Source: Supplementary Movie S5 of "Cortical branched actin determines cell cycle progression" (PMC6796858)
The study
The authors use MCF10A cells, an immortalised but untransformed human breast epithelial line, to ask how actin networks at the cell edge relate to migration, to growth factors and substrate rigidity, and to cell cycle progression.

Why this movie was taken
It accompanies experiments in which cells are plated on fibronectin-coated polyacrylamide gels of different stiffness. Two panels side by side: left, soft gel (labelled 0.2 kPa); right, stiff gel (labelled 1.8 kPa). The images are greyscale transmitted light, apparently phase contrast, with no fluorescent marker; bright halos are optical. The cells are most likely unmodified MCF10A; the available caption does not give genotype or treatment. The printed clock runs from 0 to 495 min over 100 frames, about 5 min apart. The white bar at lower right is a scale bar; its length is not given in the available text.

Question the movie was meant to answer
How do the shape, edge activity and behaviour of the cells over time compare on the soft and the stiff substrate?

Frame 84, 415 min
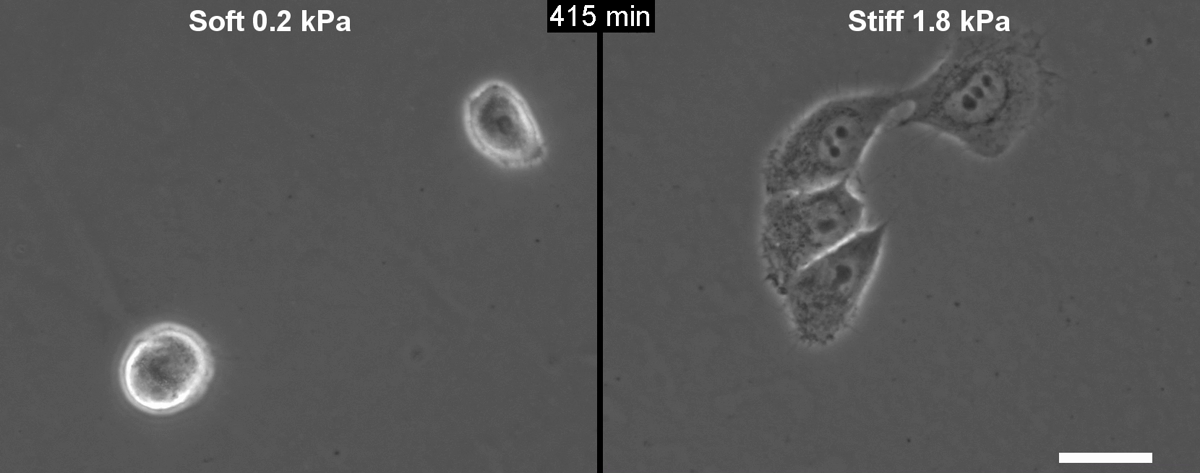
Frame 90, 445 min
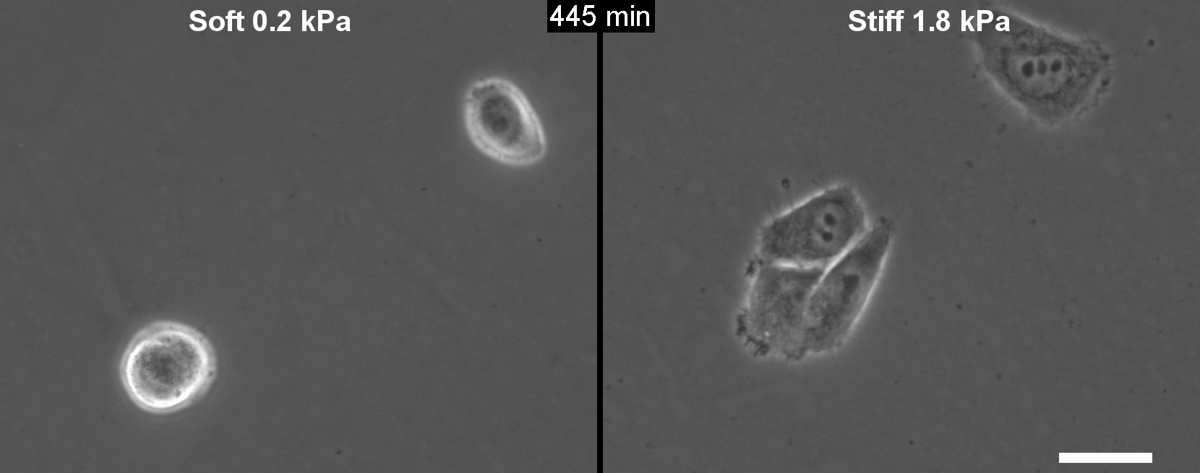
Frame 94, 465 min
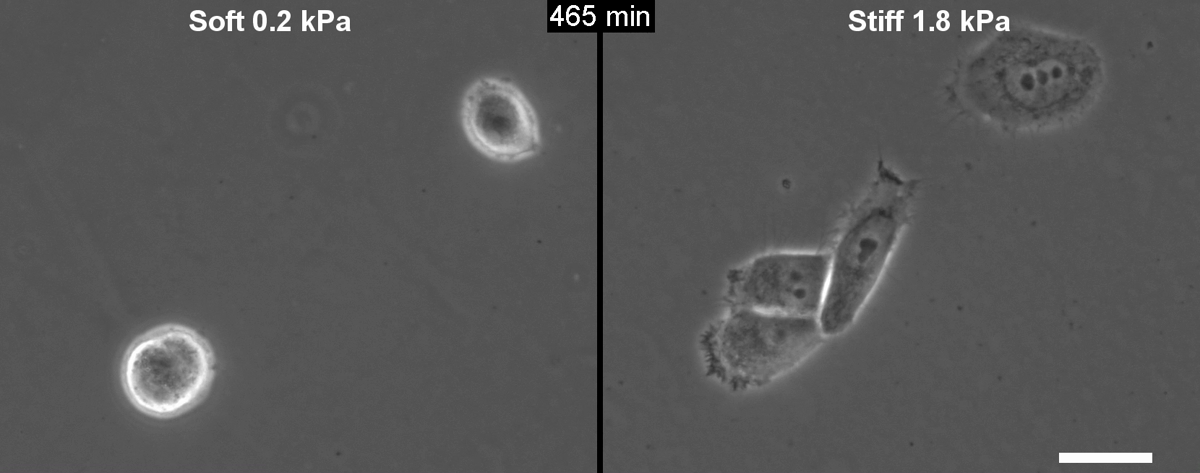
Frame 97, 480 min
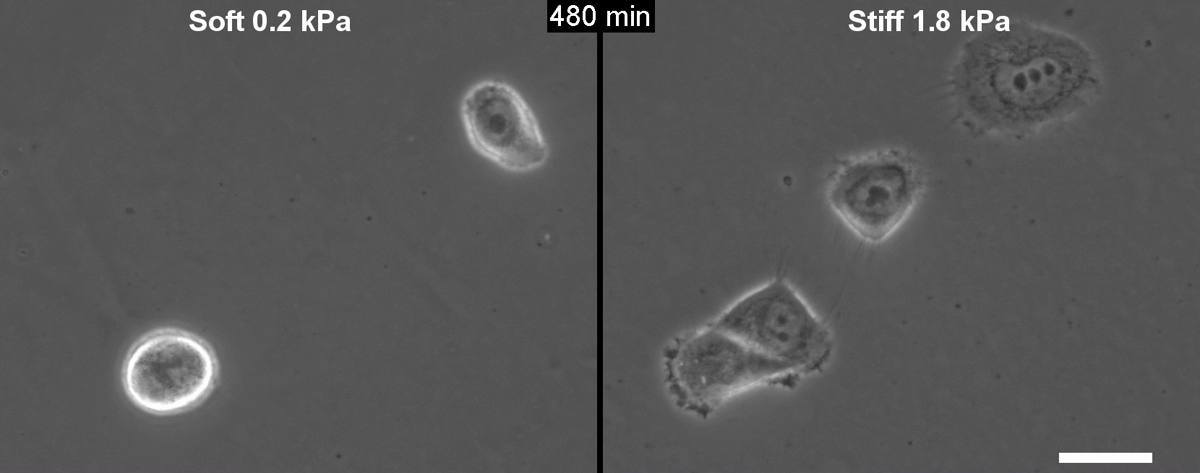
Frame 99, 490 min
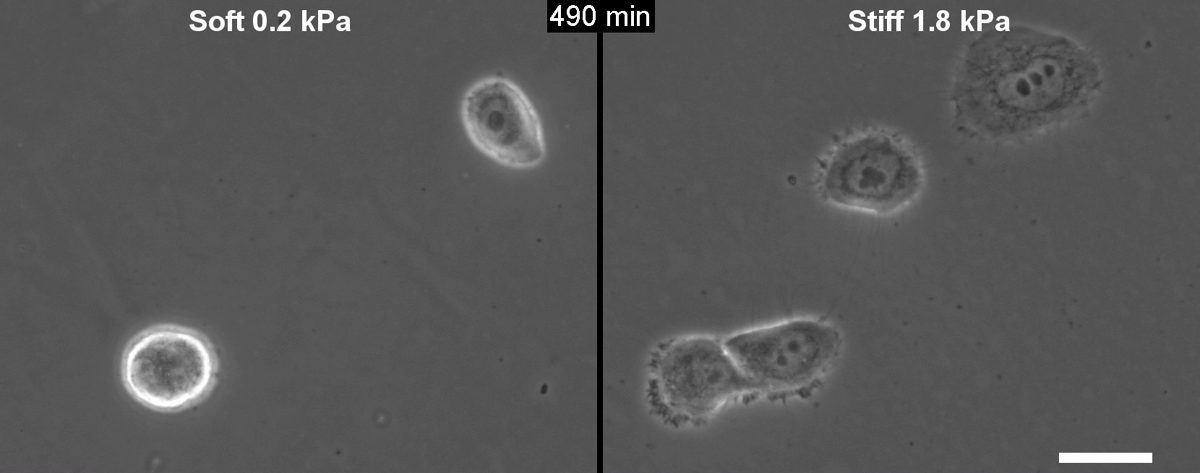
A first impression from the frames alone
After hours near its starting place, the lower cell reverses its front and moves onto ground the group had left. Seen: up to about 420 min the lower cell's spiked or ruffled end points away from the group and its nucleus barely moves. After the middle cell breaks free and the outer daughter recoils and touches the lower cell, the lower cell's leading tip appears on the opposite side, between about 435 and 465 min. It then slides past the sisters and moves toward the middle cell, over gel the group occupied earlier. The notes describe its acceleration but not the near-reversal or the reuse of ground. Inference: the recoil or new contact could have reset polarity, or a matrix footprint could guide it. Chance repolarisation remains possible.

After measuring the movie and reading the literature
Cell turns back as its neighbour breaks free
On the stiff gel one breast epithelial cell (1 of the 4 in its group), led by its lower end, reversed direction as a neighbouring pair separated, grew a new front where its tail had been, and moved back over ground its group had used; what caused the reversal cannot be told from this movie.

The cause of this reversal could not be tested: it is one event in one cell, with no polarity marker and frames 5 min apart.

The reversal itself is real. On the stiff gel, the lowest cell of a four-cell group turns back. With gel drift removed, its nucleus is nearly still for the first five hours (2.3 µm, frames 13–60). It is not still up to 420 min, as the first reader wrote: from frame 66 to 87 it moves 13 µm away from the group, led by its spiked lower edge. It turns at frame 87 (430 min) and travels 28 µm the opposite way by frame 100, at up to 34 µm/h. The turn is 148–176° depending on the window. A kymograph shows the lower edge advancing until frames 87–88 and then withdrawing, and the upper end withdrawing until 87 and then extending. That upper end is a smooth, retracting tail; a ruffled tip first appears on it at frame 89. The reader's refutation test, a front on that side before 425 min, is not met.

Several events crowd together. The thread between the middle cell and the outer daughter is intact at frame 86 and broken at 87; the outer daughter touches the cell's tip at 87–88; the inner daughter's lamellipodium overtakes the cell's old front from about 88, at or after the turn. The tail was already retracting from frame 82, which speaks against recoil as the first step. The outer daughter and lower cell then slide past each other by about 155°. Contact-driven reversal and walking past are known outcomes of collisions, so I favour contact guidance, at 45%, with chance repolarisation close behind.

Reuse of ground is weak evidence. The cell ends 99–100% on gel the group had covered, but 11% of directions would do that, and a cell turning toward the group's old place must. Of the four cells, two end on used ground; the daughter pair goes to fresh gel (7–25% overlap). Footprint memory is known for MDCK, Caco2 and some RPE1 cells; nothing here tests it.

In companion movies, two cells free of contact also reverse over their own tracks (S2 esiARPC2, S3 GFP-ARPC1A). Both have altered Arp2/3, and the S2 control did not reverse. After two thread breaks in S4, none of four cells reversed promptly, though one turned its front partly.

The source paper uses this movie only to show lamellipodia and migration with stiffness. This is an ordinary event, neatly timed. Many separations, filmed every minute or faster, would be needed to tell recoil from contact.

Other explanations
1) Spontaneous repolarisation, timing coincidental (~38%). For: 2 cells free of contact, in S2 (esiARPC2) and S3 (GFP-ARPC1A), turn about 180° with no tether event. Against: both have altered Arp2/3; the S2 control does not reverse; coincidence within ~5–10 min.
2) Recoil / release of tension resets polarity of the bystander (~8%). For: turning point frame 87 is the first frame with the thread broken (1 of 1). Against: the lower cell had no direct link to the snapped thread; its own tail was retracting from frame 82, before the break; 0 of 4 S4 cells reversed promptly after thread breaks (these were direct partners, not bystanders).
3) Matrix footprint guides it (~7%). For: 99–100% overlap with used ground; some other epithelial cells do this. Against: the daughter pair went onto fresh gel (7–25% overlap); the gel is already fibronectin-coated; about 11% of directions give this overlap by chance, and a turn toward the group's earlier place gives it by geometry. Matrix was not imaged.
4) Artefact (drift, focus, spliced frames, identity swap) (~2%). Against: drift <=1.2 µm versus 28 µm; nucleolus traceable through frames 81–100.

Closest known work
Nearest opened: PMC8257581 (opened by passages), Cell migration guided by long-lived spatial memory: isolated MDCK, Caco2 and some RPE1 cells reverse polarity at the edge of ground they have visited; MDCK deposit fibronectin and laminin. Same: reversal and return over used ground. Differs: many isolated cells, conditioned-substrate test, own footprint; here one MCF10A cell in a group, on fibronectin-coated gel, while its sisters go to fresh ground. Left as new: only the near-coincidence of one reversal with a neighbour's separation.
PMC5161303 (abstract only): collisions on lines end in reversal, sticking or walking past; same repertoire, different geometry.
PMC3773336 (abstract only): contact inhibition of locomotion = change of direction after contact.
PMC7153896 (abstract only): cells in short lanes depolarise then repolarise to the opposite end, with no neighbour.
PMC4552721 (abstract only): contact-induced repolarisation in neural crest after loss of E-cadherin; different cell type.
No paper on bystander reversal after a neighbour's tether breaks appeared in three relevant searches; absence from so few searches is weak evidence.

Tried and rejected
Automatic tracking of the two daughters failed (bad seeds) and of the lower cell after frame 94; those positions were re-seeded by hand and, for the lower cell, re-snapped to the nucleolus. Extraction of drawn tracks from S3 gave too few points; S4 turn values fall partly after the drawn tracks end and were not used, so the S3 reversal rests on the drawn track seen by eye. 'The upper-right point was already the front' was rejected: it is retracting until frame 87. The footprint test by overlap was rejected as uninformative. My first draft had the inner daughter heading the cell off; its front arrives at or after the turn, so that explanation was lowered from 60% to 45%.

